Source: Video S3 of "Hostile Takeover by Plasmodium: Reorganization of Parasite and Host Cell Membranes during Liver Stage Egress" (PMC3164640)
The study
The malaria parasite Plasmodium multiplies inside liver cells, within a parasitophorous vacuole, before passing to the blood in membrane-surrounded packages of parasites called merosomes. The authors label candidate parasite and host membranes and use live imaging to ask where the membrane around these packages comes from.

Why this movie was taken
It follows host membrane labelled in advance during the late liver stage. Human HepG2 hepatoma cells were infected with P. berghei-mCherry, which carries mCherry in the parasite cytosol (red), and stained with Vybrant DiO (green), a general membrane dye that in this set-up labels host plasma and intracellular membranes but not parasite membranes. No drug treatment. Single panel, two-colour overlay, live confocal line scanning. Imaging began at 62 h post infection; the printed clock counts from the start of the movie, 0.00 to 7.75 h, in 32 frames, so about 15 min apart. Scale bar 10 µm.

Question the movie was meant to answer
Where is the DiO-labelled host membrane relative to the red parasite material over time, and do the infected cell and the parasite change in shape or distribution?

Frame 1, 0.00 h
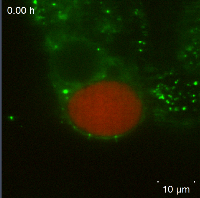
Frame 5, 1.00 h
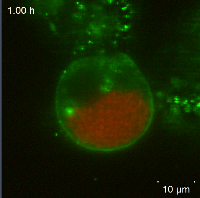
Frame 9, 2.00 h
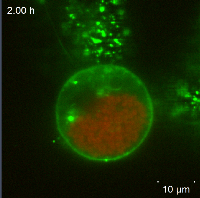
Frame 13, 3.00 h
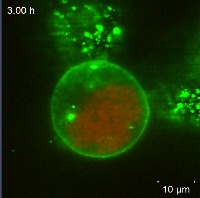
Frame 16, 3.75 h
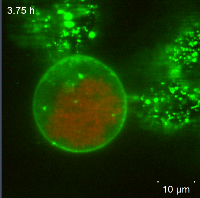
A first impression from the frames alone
The infected cell keeps DiO in a smooth plasma-membrane rim, while neighbours show puncta and almost no continuous rim. Seen: from 1.00 h to the end the infected cell has a bright, nearly unbroken DiO rim and only a few internal puncta. Both neighbours hold dozens of puncta that grow into bodies several micrometres wide. Where their curved edges come into view (about 5.25-7.75 h) the outline is a string of puncta, not a smooth rim. Established: membrane dyes normally reach endosomes and lysosomes by endocytosis. Inference: the infected cell may take up little plasma membrane late in infection, which would keep intact membrane available for wrapping merozoites. Optical geometry is a rival for the early frames, because a sphere's wall is cut edge-on and a spread cell's is not. It is weaker for the late, rounded edges of the neighbours.

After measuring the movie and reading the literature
Infected cell keeps a smooth dyed edge
In one movie, a malaria-infected liver cell kept its membrane dye in a smooth line at its edge as it rounded up, while its neighbours gathered the dye into bright internal spots and had dotted edges; whether the infected cell had stopped taking in membrane was not tested.

No test of membrane uptake could be run: there is no tracer, z-stack, rounded uninfected control or second DiO movie. The finding rests on one infected cell and its neighbours in one movie.

Within that limit, the contrast is real. In 28 of 28 fitted frames the infected cell has a smooth rim, which brightens from 67 to about 130 grey levels. The share of dye in bright spots was lower in its cytoplasm than in neighbours in 17 of 17 frames sampled: never above 0.10, against a rise from 0.12 to nearly 0.3, with neighbouring bodies growing to 23 µm2. One neighbour's curved edge, traced in four frames, varied two to three times more than the infected rim; none of 476 infected windows of equal length reached its value, one tying at two decimals.

Several measurements cut the other way. Spots per cytoplasm area were more, not fewer, in the infected cell in 8 of 8 sampled frames from 4.25 h. The neighbour edge is dotted but not short of dye; at 6 h its median was brighter than the infected rim. A second neighbour's edge was partly continuous at 6.25-7 h. The infected rim-to-interior ratio stayed flat after 1.75 h, so dye was not increasingly held at the rim. The infected edge was itself dotted in the first frame.

Reduced uptake of plasma membrane is one explanation, not a result. For it: dye was removed after one hour, so neighbours' growing bodies suggest continuing traffic; an infected cell at 48 h had many spots, so their scarcity probably arises later; mitochondria fail and PIP2 reporters leave the membrane after vacuole rupture, which could slow endocytosis. Against it: membrane proteins are lost from the surface and found in vesicles in this period, spots were already few at the first frame, and signal rose in all cells after wash-out, so loading was not a clean pulse. Unequal supply, lipid spread by other routes, or recycling remain open.

The source prints the contrast in Fig. 4 without comment. The nearest other paper opened, Burda 2017, reports loss of phospholipid reporters and proteins from this membrane, with no DiO in the passages read. What is left as new is the measured contrast with neighbours, in one cell. Lipid retained while protein is cleared would need both labels in one cell, with an uptake pulse. A role in wrapping merozoites is untested.

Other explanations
1. Unequal dye loading or supply (about 0.25). For: mean signal rises in the infected cell (46 to 80) and neighbours (34 to 80, saturating) after wash-out, so dye still arrives, or gain or plane changed; loose specks are visible and neighbours may collect aggregates. Against: the infected rim is at least as bright as the neighbour edge between dots.
2. Lipid dye spreads by other routes, or membrane returns to the surface, in the infected cell (about 0.2). For: interior signal rises with the rim (core 38 to 66; may include out-of-focus light and red bleed) and rim/core stays flat. Endocytosis could then be normal. Not excluded.
3. Geometry or focal plane (about 0.1). For: a large sphere is cut edge-on, neighbours perhaps nearer top or bottom, no z-stack. Against: one neighbour's curved edge round a dark interior stays dotted; geometry does not explain growing bodies.
4. Endosomes and lysosomes taken up by the parasite vacuole (about 0.05). For: host lysosomal SNAREs are recruited to the PVM (PMC13072298, abstract only). Against: the 48-hpi infected cell has many DiO puncta outside the vacuole, and DiO does not label the PVM.
Display saturation exaggerates the contrast but cannot make a dotted rim.

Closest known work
Nearest opened: PMC3164640 (source, opened in part): same movie, DiO rim around the detaching cell reported. Left as new: the contrast with neighbours and its measurement. PMC5388802 (Burda 2017, opened in part): same stage and membrane; after PVM rupture PIP2, PIP3 and PS reporters and many membrane proteins are lost from the host membrane, several becoming condensed or vesicular; passages read give no DiO, uptake assay or neighbour comparison. PMC11582615 (keyword passages only): TFEB and lysosomal biogenesis in infected cells; no membrane dye result seen. PMC13072298 (abstract only, not opened): lysosome-PVM fusion, a different process.

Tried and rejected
Fewer puncta per area in the infected cell: fails in 8 of 8 sampled frames from 18 on. Neighbour edge poor in dye: fails, its median matches or exceeds the infected arc at frame 25. Progressive retention at the rim: fails, rim/core flat after frame 8. Geometry alone: weakened by 1 neighbour edge in 4 frames, not excluded for other neighbours. Saturation as cause: the infected rim is mostly unsaturated and neighbour dots are discrete. Bleaching: green rises throughout. Constant green gain could not be verified; red stays about constant after frame 3. Not run: any uptake test, z-stack or second DiO movie (none available).

